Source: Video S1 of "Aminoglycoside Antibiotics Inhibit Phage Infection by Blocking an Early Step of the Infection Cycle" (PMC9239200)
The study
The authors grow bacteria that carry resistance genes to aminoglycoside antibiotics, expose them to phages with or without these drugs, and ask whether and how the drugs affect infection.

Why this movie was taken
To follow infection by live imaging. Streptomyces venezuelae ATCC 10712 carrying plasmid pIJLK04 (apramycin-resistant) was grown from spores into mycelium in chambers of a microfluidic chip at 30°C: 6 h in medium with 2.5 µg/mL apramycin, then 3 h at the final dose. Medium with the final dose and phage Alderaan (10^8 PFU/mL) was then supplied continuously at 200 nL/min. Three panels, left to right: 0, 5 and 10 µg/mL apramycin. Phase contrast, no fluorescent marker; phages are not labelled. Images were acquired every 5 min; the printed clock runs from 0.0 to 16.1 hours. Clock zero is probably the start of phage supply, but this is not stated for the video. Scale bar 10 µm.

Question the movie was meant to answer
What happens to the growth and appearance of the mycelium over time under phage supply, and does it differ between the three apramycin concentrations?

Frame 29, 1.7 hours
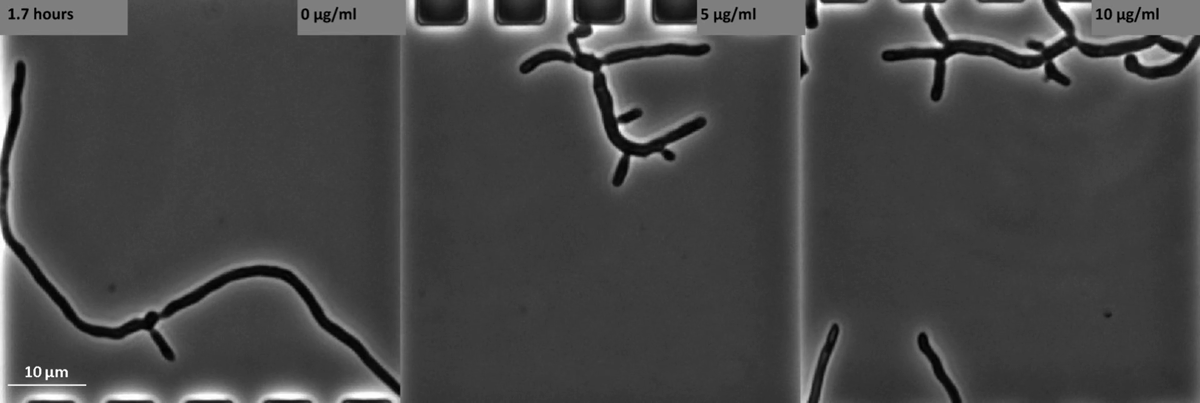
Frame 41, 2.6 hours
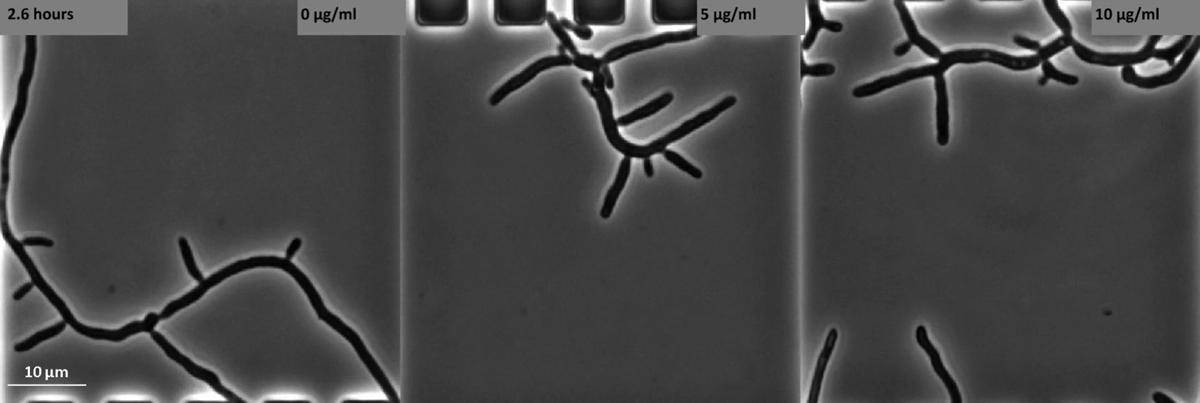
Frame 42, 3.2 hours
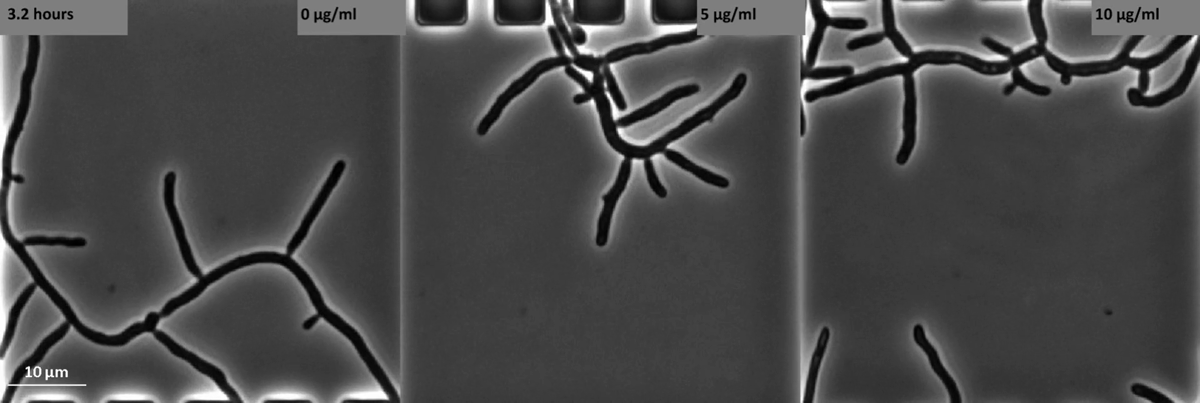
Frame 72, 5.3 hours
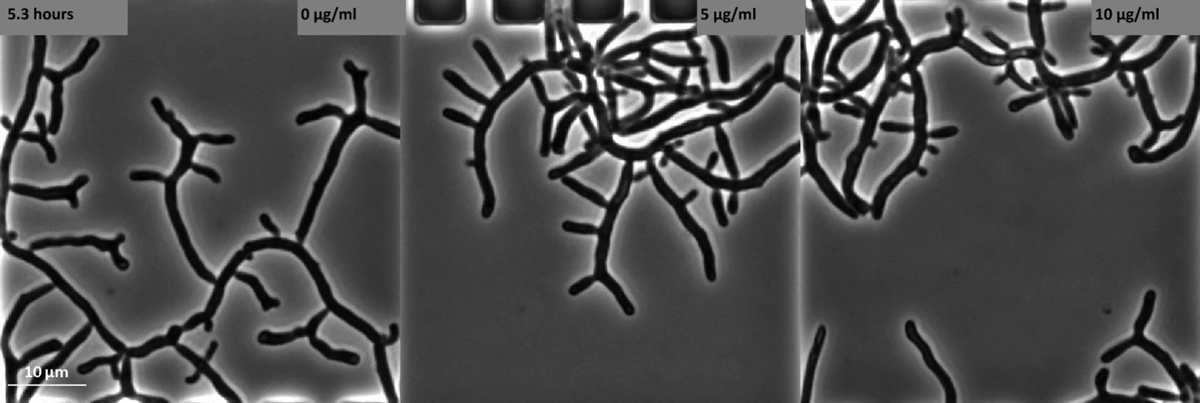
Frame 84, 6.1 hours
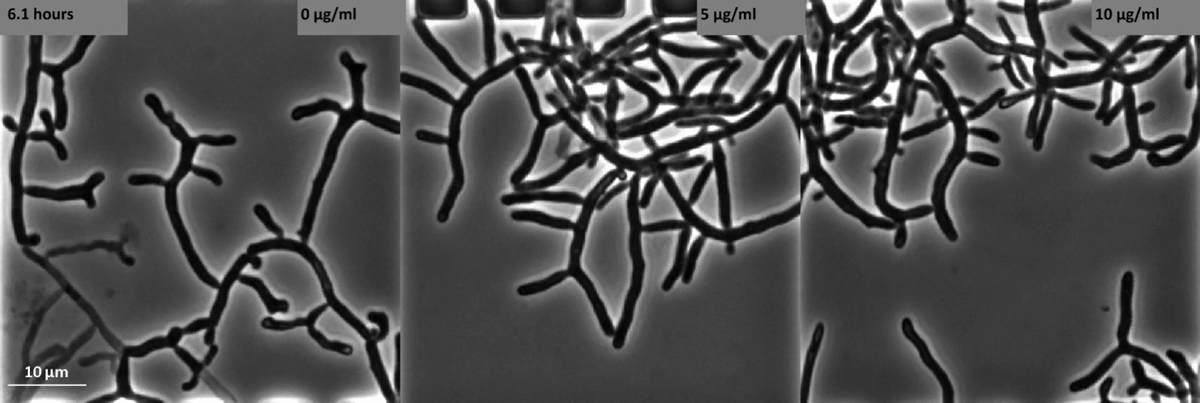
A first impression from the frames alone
A clock jump near 3 h may mark phage arrival, so clock zero may not be the start of phage supply. Seen: the printed clock advances by about 0.43 h per new image, but goes from 2.6 to 3.2 h in one step, then resumes its old rhythm. The jump coincides with a bodily shift of the 10 µg/mL mycelium while the dust speck there stays put. Drug-free tip forking and slowing follow. The background gives 3 h at final dose before phage. Inference: clock zero may be the start of that 3 h step, with phage switched in during a pause near 3 h. Phage-to-first-lysis would then be about 3 h rather than 6 h, the early lag with apramycin would be a phage-free drug effect, and the hypha lost at 10 µg/mL before 0.9 h could not be a phage victim. An ordinary acquisition pause or refocus would look the same.

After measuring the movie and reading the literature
Phage arrives three hours into the movie clock
The time-lapse clock skips forward once near 3 hours, and matching the movie to the paper's own labelled pictures shows that phages were added at about that point, so the first bacteria burst roughly 3 hours, not 6 hours, after phage supply began.

A phage movie is only as informative as its time zero. The first reader suspected that the printed clock starts before the phage does. The observation holds and the inference is well supported, but the source paper already contains the answer in a figure. The direct tests, pump log and image metadata, could not be run.

The film shows 39 distinct images. One of their 38 time steps is irregular: 2.6 to 3.2 h. Allowing for rounding it is 37-40 min against about 25 min, and the interval is slightly longer before it than after, as if two acquisitions had been joined. Across it the main 10 ug/mL hypha moves about 31 px sideways while a dust speck stays put, and the 5 ug/mL background brightens lastingly; the other two panels' backgrounds do not. A medium change, a refocus or a restart could each leave such traces, so the cause of the pause is inferred.

The decisive evidence is Fig. 2b, whose insets are defined as times after infection. It shows two of the three movie chambers. For its '0 h' pair, 6 of 6 branches measured by eye place it at clock 3.11-3.19 h. The 1, 3 and 5 h pairs match clock just after 4.0, about 6.1 and 7.8-8.2 h. Thus 4 of 4 labels agree with one offset. Methods describe 3 h at final dose before phage, so clock zero is very probably the start of that phage-free step.

Three readings change. First lysis, clock 5.7-6.1 h, comes 2.6-3.0 h after infection zero; batch cultures release phage between 2 and 4 h, with one assay showing a rise by 2 h. The slower growth with apramycin before the gap happened without phage, as uninfected batch cultures also lag. And the one 10 ug/mL hypha that paled between clock 0.4 and 0.9 h was not a victim of the supplied phage.

Open is the response after the switch. Drug-free tips inside the field rose from 5 to 20 between clock 3.2 and 4.0 h and then slowed. Phage, lysate, flow or ordinary branching could cause this; there is one chamber per dose and no phage-free control. I found no report of early tip forking in the few papers searched, a weak negative.

The result is a timing correction, useful to anyone reusing the movie and low in biological novelty. Movie and figure scale bars also disagree by about 30%.

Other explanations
1. Phage flowed from clock 0.0 and the jump is an unrelated pause. 0.03. For: the video legend does not define the clock. Against: Fig. 2b labels the picture near clock 3.1 h '0 h after infection'; 4 of 4 labels agree.
2. The gap is a refocus, restart or skipped image unrelated to the medium change. 0.15 for the cause of the gap; it does not rescue clock zero as phage start. For: the lasting background step at 5 ug/mL is what a refocus or restart could leave. Against: 0 and 10 ug/mL show no step, and the gap falls where the protocol puts the switch. Refocusing during the switch is also possible.
3. Figure mislabelled, clock right. 0.02. Against: 4 of 4 labels would have to be wrong by the same amount.
4. The 10 ug/mL displacement is growth pushing, not flow. 0.4. For: crowded mycelium nearby, seen in only 1 of 3 panels, and bends move later by growth in other panels. Against: one 4 um move confined to this interval.

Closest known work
PMC9239200 (source, opened): same experiment and chambers; Fig. 2b gives the infection clock. Left as new: only the explicit 3.1 h offset and its effect on reading the movie.
PMC10117723 (opened by keyword): same phage and host, plaque dynamics and transcriptomics; early repression of developmental genes; the passages found describe no live imaging of tip forking.
PMC7650747, PMC6727546 and PMC6262040 (abstract openings only, not opened): isolation of Alderaan, and microfluidic imaging of Streptomyces growth; no phage timing comparison seen there.

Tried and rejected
An earlier draft of this report said there was no focus or background step. Re-measuring hypha-free areas showed a lasting step in the 5 ug/mL panel, so that statement was wrong and is corrected. Registration of areas that hyphae later invaded gave meaningless shifts. Small-template tracking of the 10 ug/mL hypha was unreliable (correlation 0.60 at the jump, and a spurious 10 px move at 1.3-1.7 h) and was replaced by a wider body template (correlation 0.83). Figure files were not available to scripts, so figure matching used coordinates read by eye. Growth across the gap could not tell 0.42 h from 0.62 h.

